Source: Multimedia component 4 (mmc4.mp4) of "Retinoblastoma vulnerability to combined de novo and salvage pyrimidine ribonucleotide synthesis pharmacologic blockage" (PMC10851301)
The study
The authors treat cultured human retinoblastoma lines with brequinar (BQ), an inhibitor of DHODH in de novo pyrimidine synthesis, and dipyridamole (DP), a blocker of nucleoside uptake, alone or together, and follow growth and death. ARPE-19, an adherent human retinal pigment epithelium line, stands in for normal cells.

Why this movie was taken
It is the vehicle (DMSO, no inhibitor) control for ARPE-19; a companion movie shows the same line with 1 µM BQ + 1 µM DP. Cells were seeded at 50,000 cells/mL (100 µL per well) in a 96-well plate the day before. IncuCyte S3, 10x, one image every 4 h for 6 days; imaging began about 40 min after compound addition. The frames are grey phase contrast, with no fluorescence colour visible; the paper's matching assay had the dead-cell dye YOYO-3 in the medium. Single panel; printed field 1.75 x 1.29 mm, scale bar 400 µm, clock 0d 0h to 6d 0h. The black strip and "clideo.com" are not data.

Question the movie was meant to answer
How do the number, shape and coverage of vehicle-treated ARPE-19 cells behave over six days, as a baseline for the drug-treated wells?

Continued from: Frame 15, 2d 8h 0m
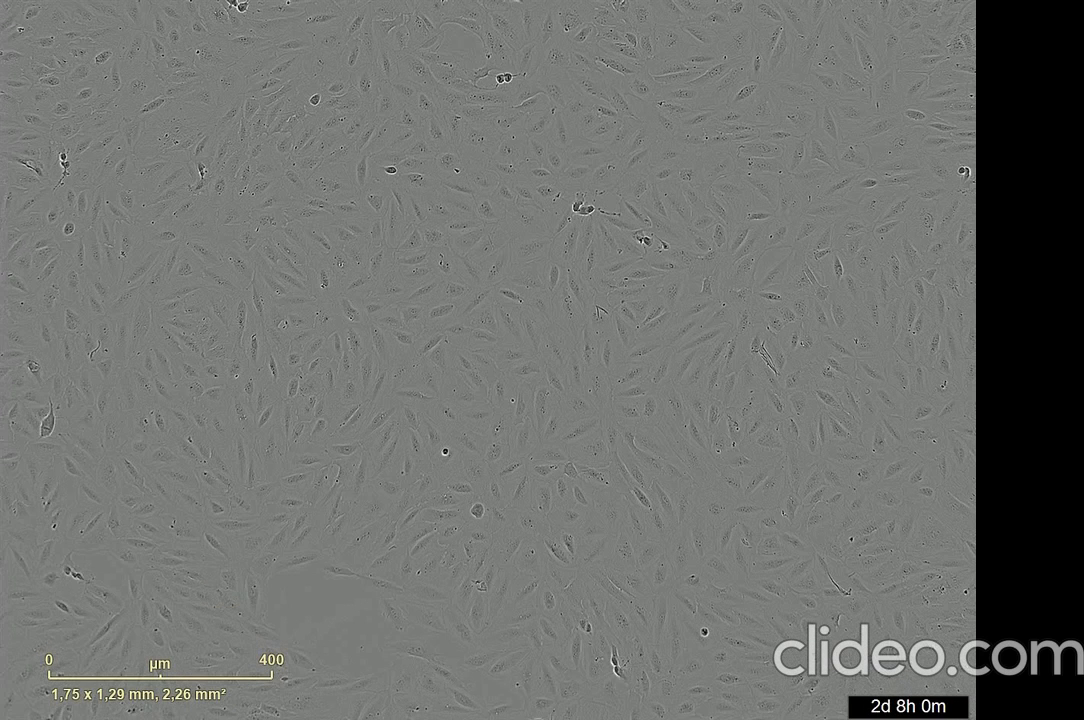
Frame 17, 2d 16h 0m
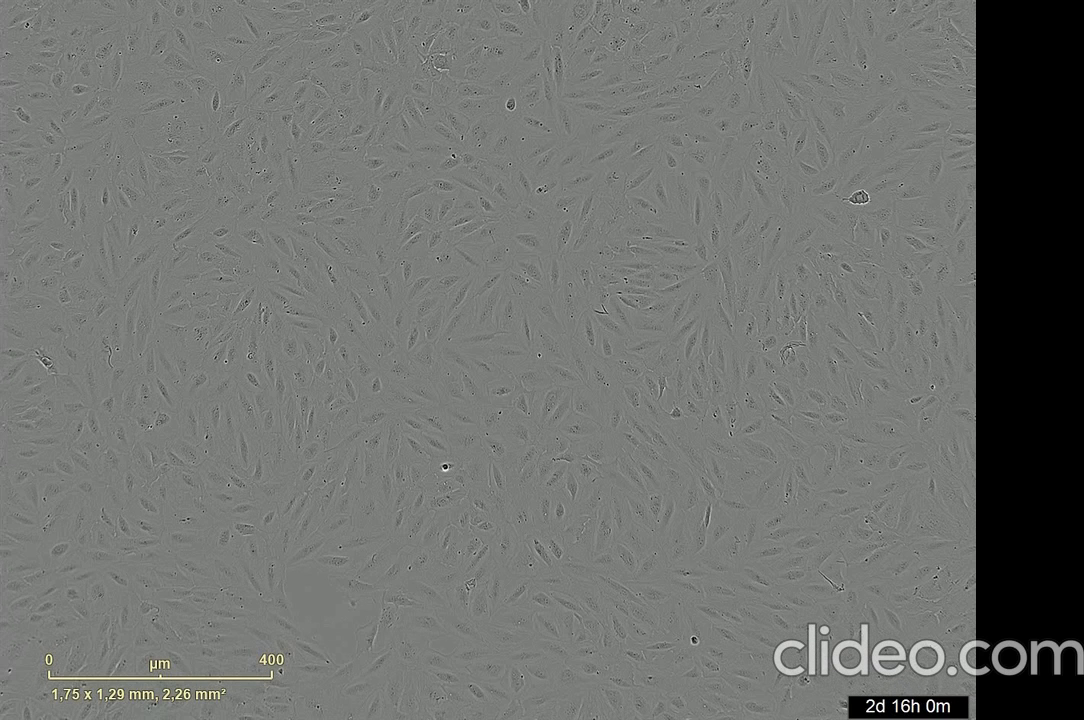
The vehicle-treated cells are now close to confluent, and flat cells are steadily taking over the last large bare patch. The lower-left clearing has narrowed since 56 h, as spindle cells crowd its left and upper margins and others extend in from the right, probably by crawling with some local division.

Divisions seen earlier have resolved. The touching pair near the top and a large tethered cell near the left edge, both present at 56 h, were gone by 60 h. Two new pairs and a round, banded cell seen at 60 h had given way to flat cells by 64 h, consistent with daughters respreading. Only a few rounded cells remain, including one banded sphere on the right, probably near metaphase. Crowding may be starting to slow cell-cycle entry, but similar lulls at 24 and 52 h were followed by more mitoses.

The refractile cell by the left edge has stayed compact for more than a day and has turned ragged, so death or arrest is far likelier than ordinary mitosis. Widespread death is not evident.

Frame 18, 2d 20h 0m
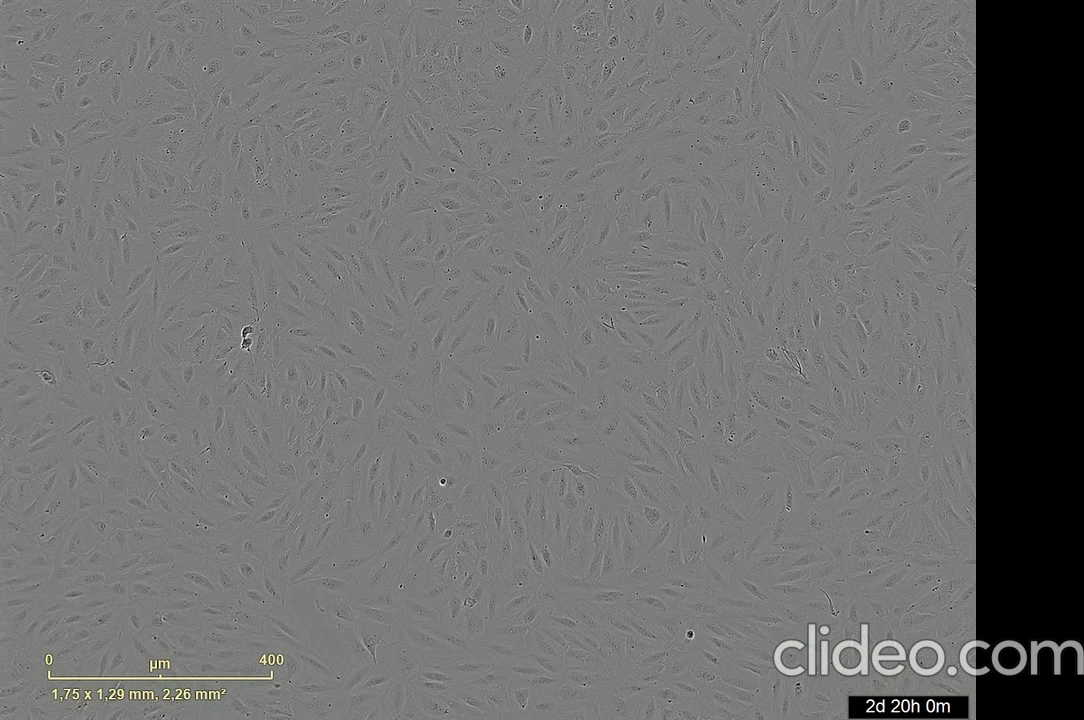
The vehicle-treated sheet is almost closed, and few cells are now caught dividing. At 68 h flat cells have covered more of the last bare patch at lower left, mostly from its upper and right sides, and one angular cell reaches into what remains. Since no mitosis is evident at its margins and cell number has hardly changed since 64 h, crawling and spreading probably account for most of this step.

The banded sphere seen on the right at 64 h has been replaced by flat cells, consistent with completed division. One bright, touching pair with short tethers has appeared left of centre. It is probably in late cytokinesis, although its lobed outline leaves a dying cell possible. With the earlier lulls at 24 and 52 h each followed by more mitoses, a second sparse image in a row slightly strengthens the case that crowding is delaying cell-cycle entry, but the counts are too small to be sure.

The refractile cell by the left edge is still compact after more than 30 h, ruling out an ordinary mitosis. The surrounding cells remain flat and intact.

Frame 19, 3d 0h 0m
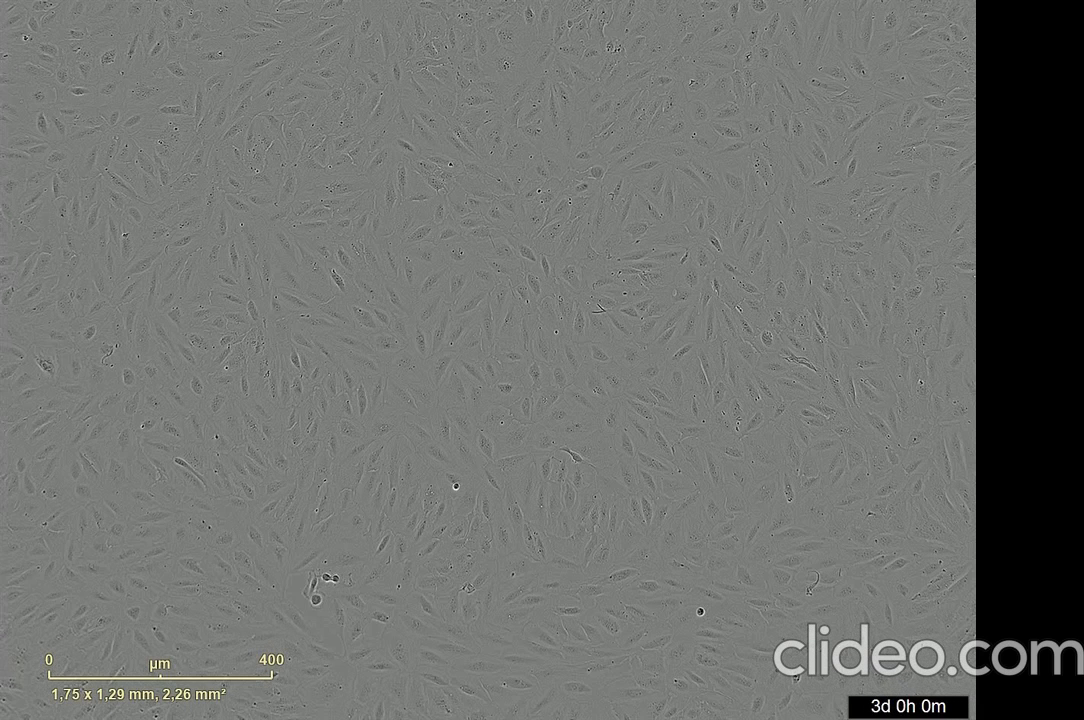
The vehicle-treated sheet is still dividing, now visibly at the margin of its last opening. At 72 h a small touching pair, probably daughters in late cytokinesis, and a nearby round cell, probably mitotic or just divided, have appeared beside the lower-left clearing, with a narrow cell next to the round one. Cells at such a free edge often have more room to spread, which may favour cell-cycle entry, but two or three cells cannot show that division is concentrated there. The clearing has shrunk to small bare strips.

The bright pair left of centre has given way to flat cells, favouring completed cytokinesis over death. Rounded cells remain scarce in the packed sheet, and its cell number is no longer rising measurably, consistent with crowding slowing the cycle. The cell by the left edge is less refractile but keeps its compact, ragged outline, so it has not respread and is still probably dead or damaged.

Elsewhere aligned spindle cells keep shifting, and one dark sphere has moved tens of micrometres relative to its surroundings, probably pushed by neighbours.

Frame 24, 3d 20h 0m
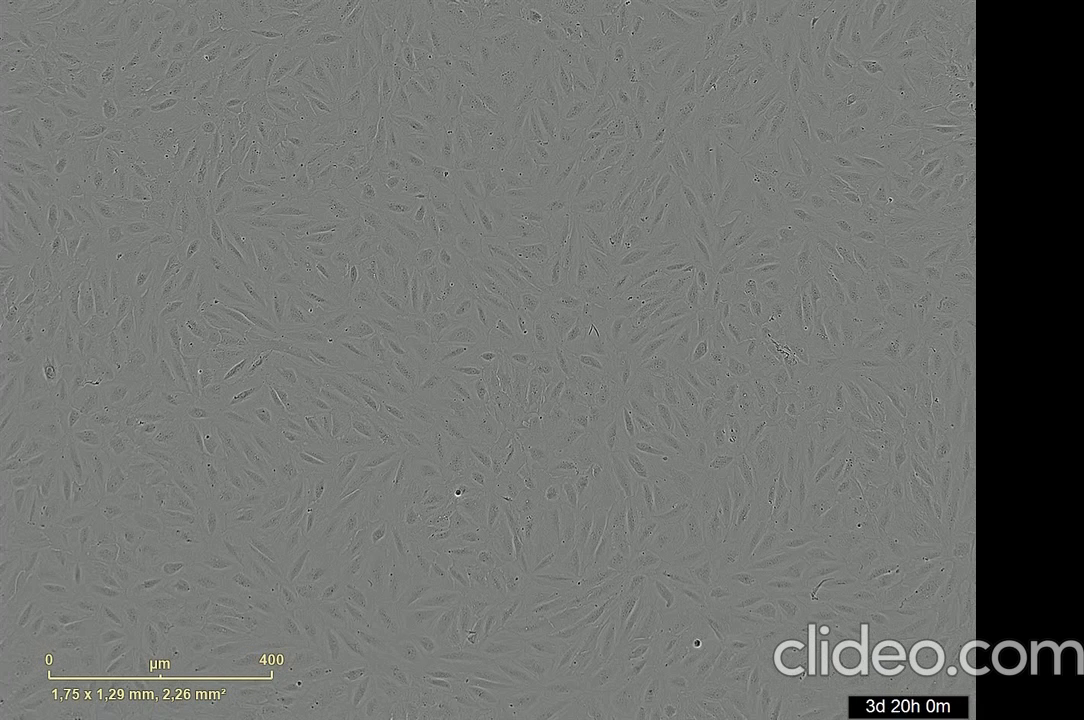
The vehicle-treated cells have closed their sheet, and division has dwindled to an occasional event. The daughters and round cell beside the last clearing had flattened by 76 h, when spindle cells already covered the site and no bare plastic remained. About four compact pairs or clusters appeared elsewhere at 76 h, then roughly one per image at 80 and 88 h. Each gave way to flatter cells, so most were probably divisions. At 92 h almost no cell is clearly rounded, and cell number has not risen since 72 h.

This longer decline strengthens the case for contact inhibition: in other epithelia, crowding restrains YAP and raises CDK inhibitors such as p27, holding cells in G1. Neither is measured here, and depleted medium could contribute. Crowded cells still shift and align in swirling, radiating groups, so motility outlasts proliferation.

The compact, granular cell by the left edge has now persisted for more than two days without spreading, so it is probably dead or severely damaged. Widespread death is not evident.

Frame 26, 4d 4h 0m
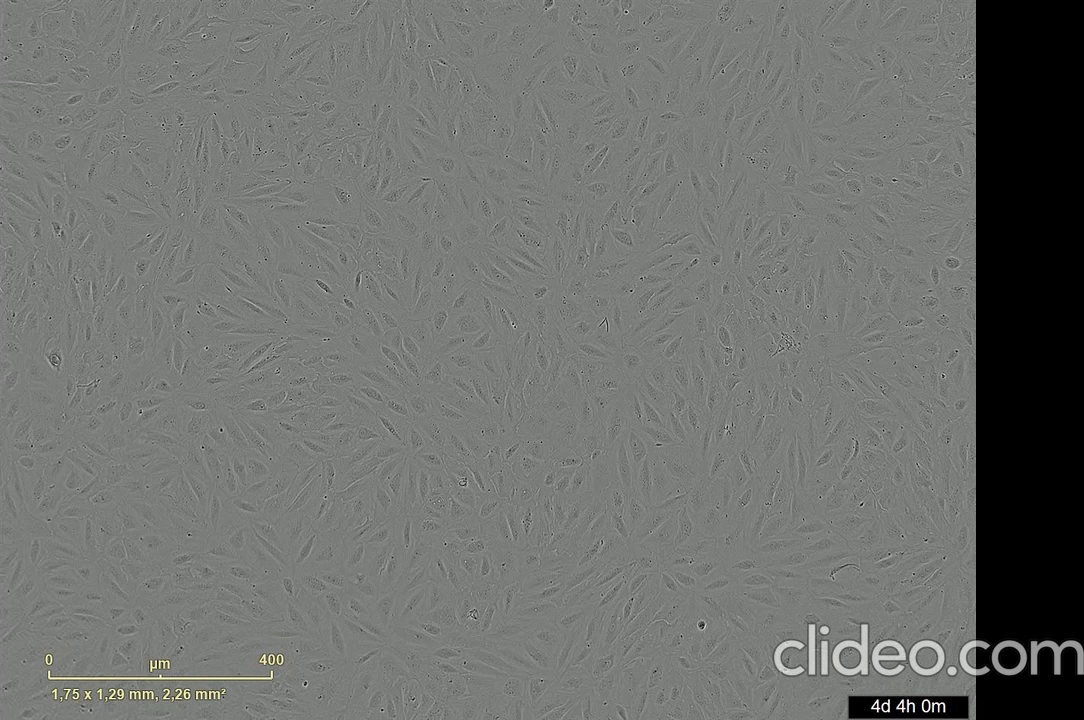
The vehicle-treated cells now hold a closed sheet that turns over very little, and what activity remains is mostly rearrangement. Between 92 and 100 h hardly any cell is clearly rounded, apart from one compact oval cell near the right edge that could be entering mitosis. Coverage and number have not visibly changed, so growth is at a plateau, as expected if most cells have left the cycle.

Individual cells still change neighbours, but several radiating groups persist, including one low in the sheet. In other dense spindle-cell cultures, neighbours align like a liquid crystal, and singular points form where orientations conflict (PMC8767198); that probably applies here to the asters.

One of two dark spheres, still dense at 96 h, has become a paler, irregular body at almost the same site by 100 h. A dead cell or debris is probably breaking down or being covered there; its neighbours may be engulfing it, since pigment epithelium is phagocytic, but uptake is not shown. A stringy patch of debris has become more granular. The damaged cell by the left edge persists, without widespread death.

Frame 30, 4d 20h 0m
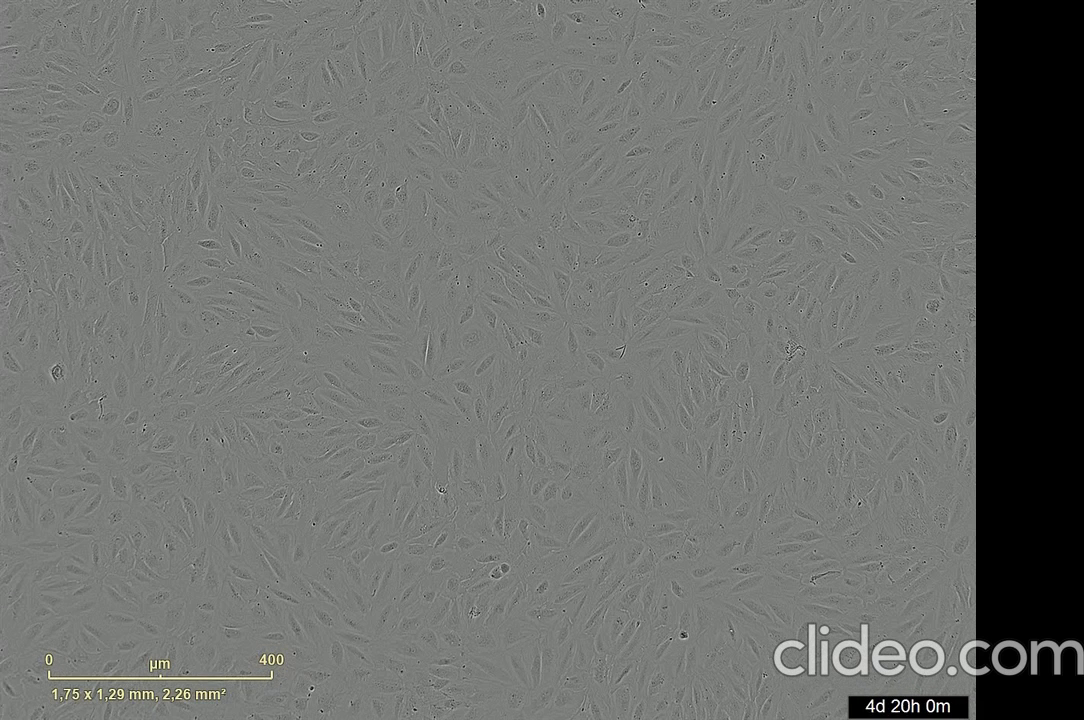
The vehicle-treated sheet stays near its growth plateau, but a few cells apparently still divide. A small touching pair of round cells appeared near the left edge at 104 h and was gone by 108 h with flat cells in its place, which fits cytokinesis and respreading. Another refractile pair is present low in the sheet at 116 h. These are probably new daughters, though the unequal contrast of the two bodies leaves death possible. With hardly any other rounded cells and no visible change in coverage or number, this fits a mostly arrested sheet in which an occasional cell still completes the cycle.

Motility continues without open space. The dark sphere and a hooked fragment low in the sheet shifted roughly 35 µm in similar directions, while a V-shaped fragment nearer the centre moved differently, suggesting that cells carry debris in local streams. The compact oval cell seen at 100 h cannot be followed reliably, so its suspected mitosis remains unconfirmed. The damaged left-edge cell persists, without widespread death.

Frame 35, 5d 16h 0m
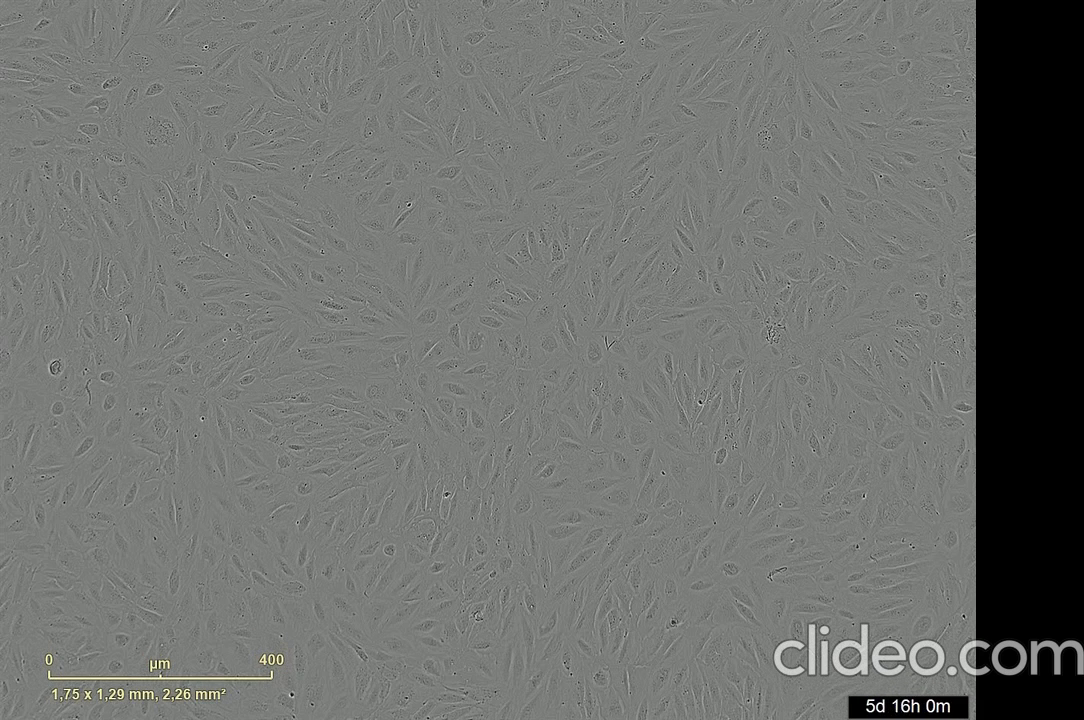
The vehicle-treated sheet remains at its plateau between 116 and 136 h: it is closed and still moving, with very little division. No unmistakable mitotic pair appears, and any change in cell number is too small to judge. One compact, refractile cell near the right edge at 128 h was gone by 132 h, which fits either a brief mitosis or detachment.

My reading of the low refractile pair at 116 h as probable daughters now looks weaker. By 120 h only a small bright body remained beside irregular debris, and it persisted at 124 h before fading, so one or both cells may have died. The left-edge damaged cell also persists, but neighbouring cells stay flat and intact.

The crowded cells still slide past each other. The hooked fragment travelled about 80 µm, mostly in the first 12 h, while the stringy debris and V-shaped fragment moved roughly 20 to 35 µm in a broadly similar direction, and the damaged cell hardly moved. This probably reflects uneven local streams of cells rather than whole-sheet drift.

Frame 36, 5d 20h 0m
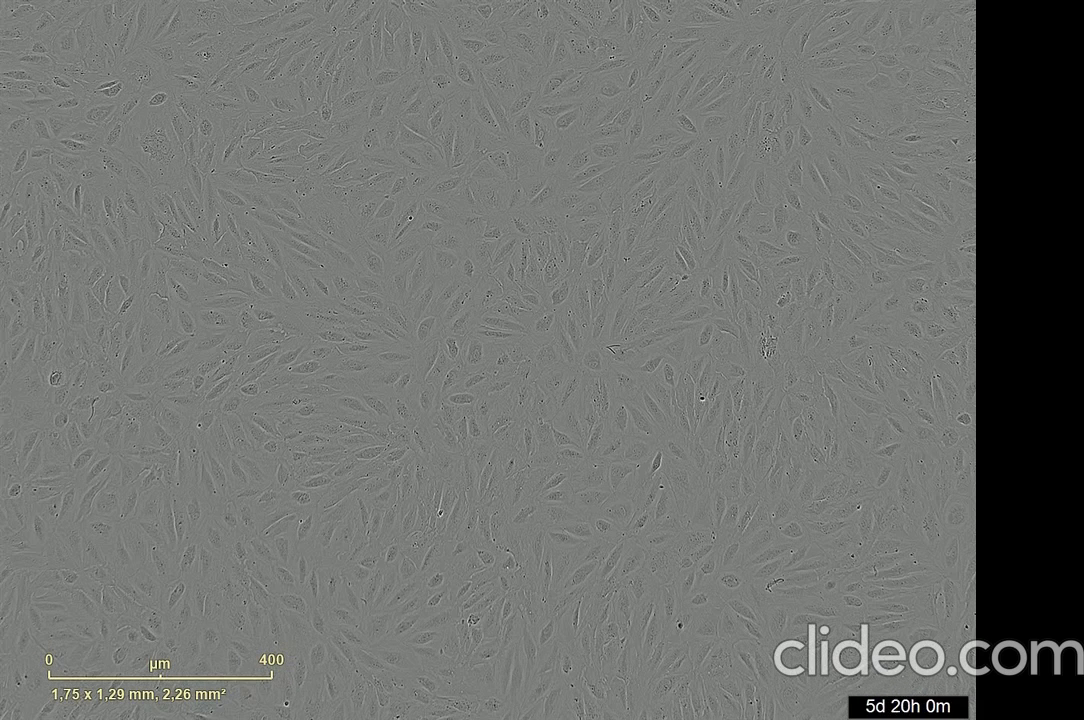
The vehicle-treated sheet remains at its plateau. Coverage and cell number have not visibly changed, and no paired daughters are evident, so most cells have probably stayed out of the cycle.

One candidate for division is a compact, lens-shaped cell near the right edge, which has become rounder and more refractile with dark material inside. It could be entering mitosis, but a cell shrinking before death would look similar, and no metaphase plate is visible.

Local movement continues. Most landmarks, including the normally stationary damaged cell, share a displacement of about 20 µm, probably a field offset rather than migration. Relative to them, the dark sphere right of centre moved about 25 µm the other way, the V-shaped fragment turned, and the nearby stringy debris became more elongated. Neighbouring cells are probably still dragging this material as they slide. The damaged cell persists, while the surrounding sheet stays flat and intact, without widespread death.

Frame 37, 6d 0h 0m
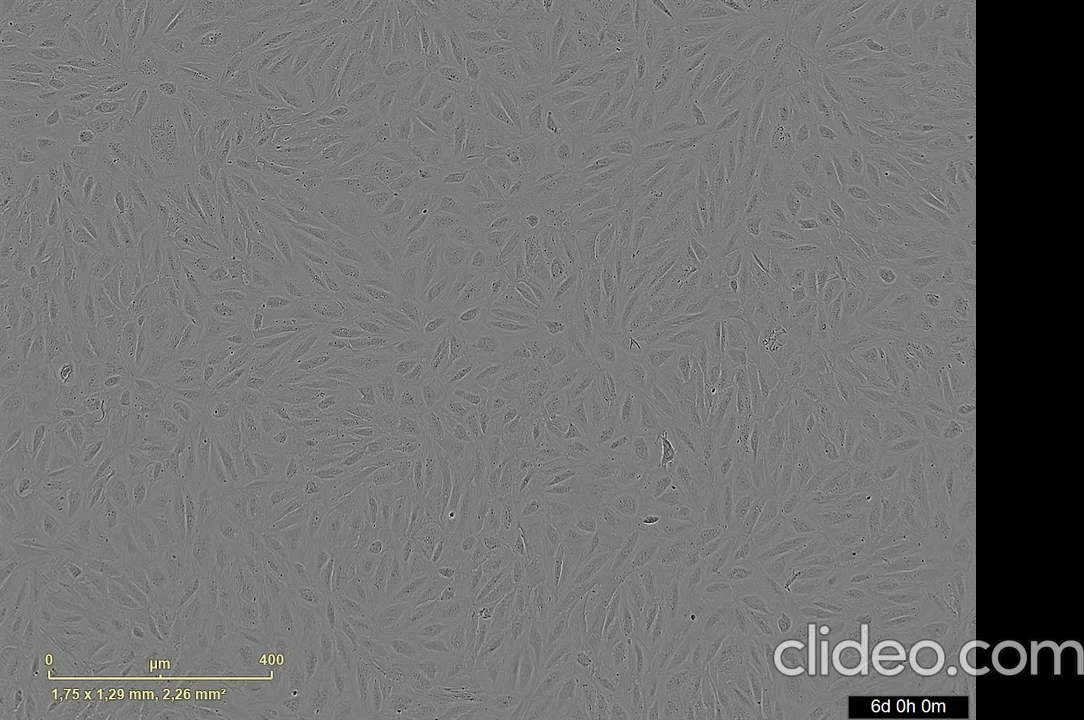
The vehicle-treated sheet ends the six days at its plateau: closed, intact and still being rearranged, with little division. Coverage and number have not visibly changed since 140 h, so most cells have probably remained out of the cycle.

One lens-shaped cell right of centre, well away from the dark sphere, has become ragged and highly refractile, with spiky edges. It is probably retracting, either on fibres into mitosis or in early death; the uneven outline slightly favours death. Another cell about 130 µm away has also just become compact and refractile and is equally ambiguous. The right-edge candidate from 140 h shows no clear daughters, so its mitosis remains unconfirmed.

Most landmarks again share about a 20 µm field offset. Against that, the V-shaped fragment turned and the stringy debris spread out, probably because neighbours still slide and pull on it.

As a baseline, these cells divided until their number was nearly three times the starting value, filled the space and largely stopped without widespread death, consistent with contact inhibition, though medium depletion is not excluded.

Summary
ARPE-19 cells crawl and divide while they have space, then slow as they crowd. DMSO leaves both nucleotide routes open: synthesis through DHODH and nucleoside uptake. At 0 h about 300 oval or spindle cells lie spread on the plastic with wide gaps between them. Rounded or paired mitotic cells are most common at 8 h and again at 28 h, and division continues through about 60 h. Rounded cells usually give way to flat ones within four hours, as expected if daughters respread. Cell number doubles by about 30 h and levels off at about 60 h. Migration and division together narrow the gaps. One large clearing remains at 56 h, only bare strips at 72 h, and the sheet is closed by 76 h. Mitoses become scarce from about 64 h, apart from a small rise at 76 h. From then to 144 h the sheet stays near a plateau while its cells still shift and align. Contact inhibition probably explains the slowdown, which begins as the last gaps close, but depleted medium could contribute.

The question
The movie answers this clearly for coverage and shape, and approximately for number. Coverage rises from sparse (0 h) through gapped (32 and 56 h) to closed (76 h), then holds (100 and 144 h). Oval and spindle cells become narrow, aligned spindles, with no uniform cobblestone sheet. Number rises about two- to threefold, almost all of it in the first 60 h; this is a count of cell bodies, less certain once they are crowded, and individual cells were not tracked. A few cells probably died, without widespread loss; dye uptake is not visible, so viability is judged from shape. In the companion inhibitor well a similar starting number rises only about 1.6-fold before levelling off, although its flatter cells may be undercounted. Because division is already rare after about 64 h, a drug's effect on proliferation should be easiest to see before then. This is one field of one well.

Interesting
1. Spindle cells form radiating groups, clear at 100 and 144 h. Neighbour alignment probably creates asters where orientations conflict. I am confident of the pattern, less of the cause. Mapping orientation and flow, with and without a myosin inhibitor, would test whether active forces shape it.

2. Divisions clustered at 8 and 28 h, with about fifteen and a dozen mitotic cells or pairs, and rose again at 56 h. However, about half a dozen or more are present in most images between, which argues against strong synchrony. Replating may have partly aligned the cycles, though chance is possible; my confidence is low. FUCCI reporters imaged every 10 minutes in several wells would decide.

3. A compact, apparently damaged cell near the left edge persisted from at least 36 h to the end, more than four days, though pigment epithelium is phagocytic and the related RPE1 line can engulf dead cells (PMC10356898). Its neighbours may lack uptake capacity, or the cell may be alive and not display "eat-me" signals. Its persistence is secure, as it is present in every image; death and failed clearance are guesses. Annexin V and a viability dye would establish its state, and fluorescent apoptotic bait would test uptake by its neighbours.

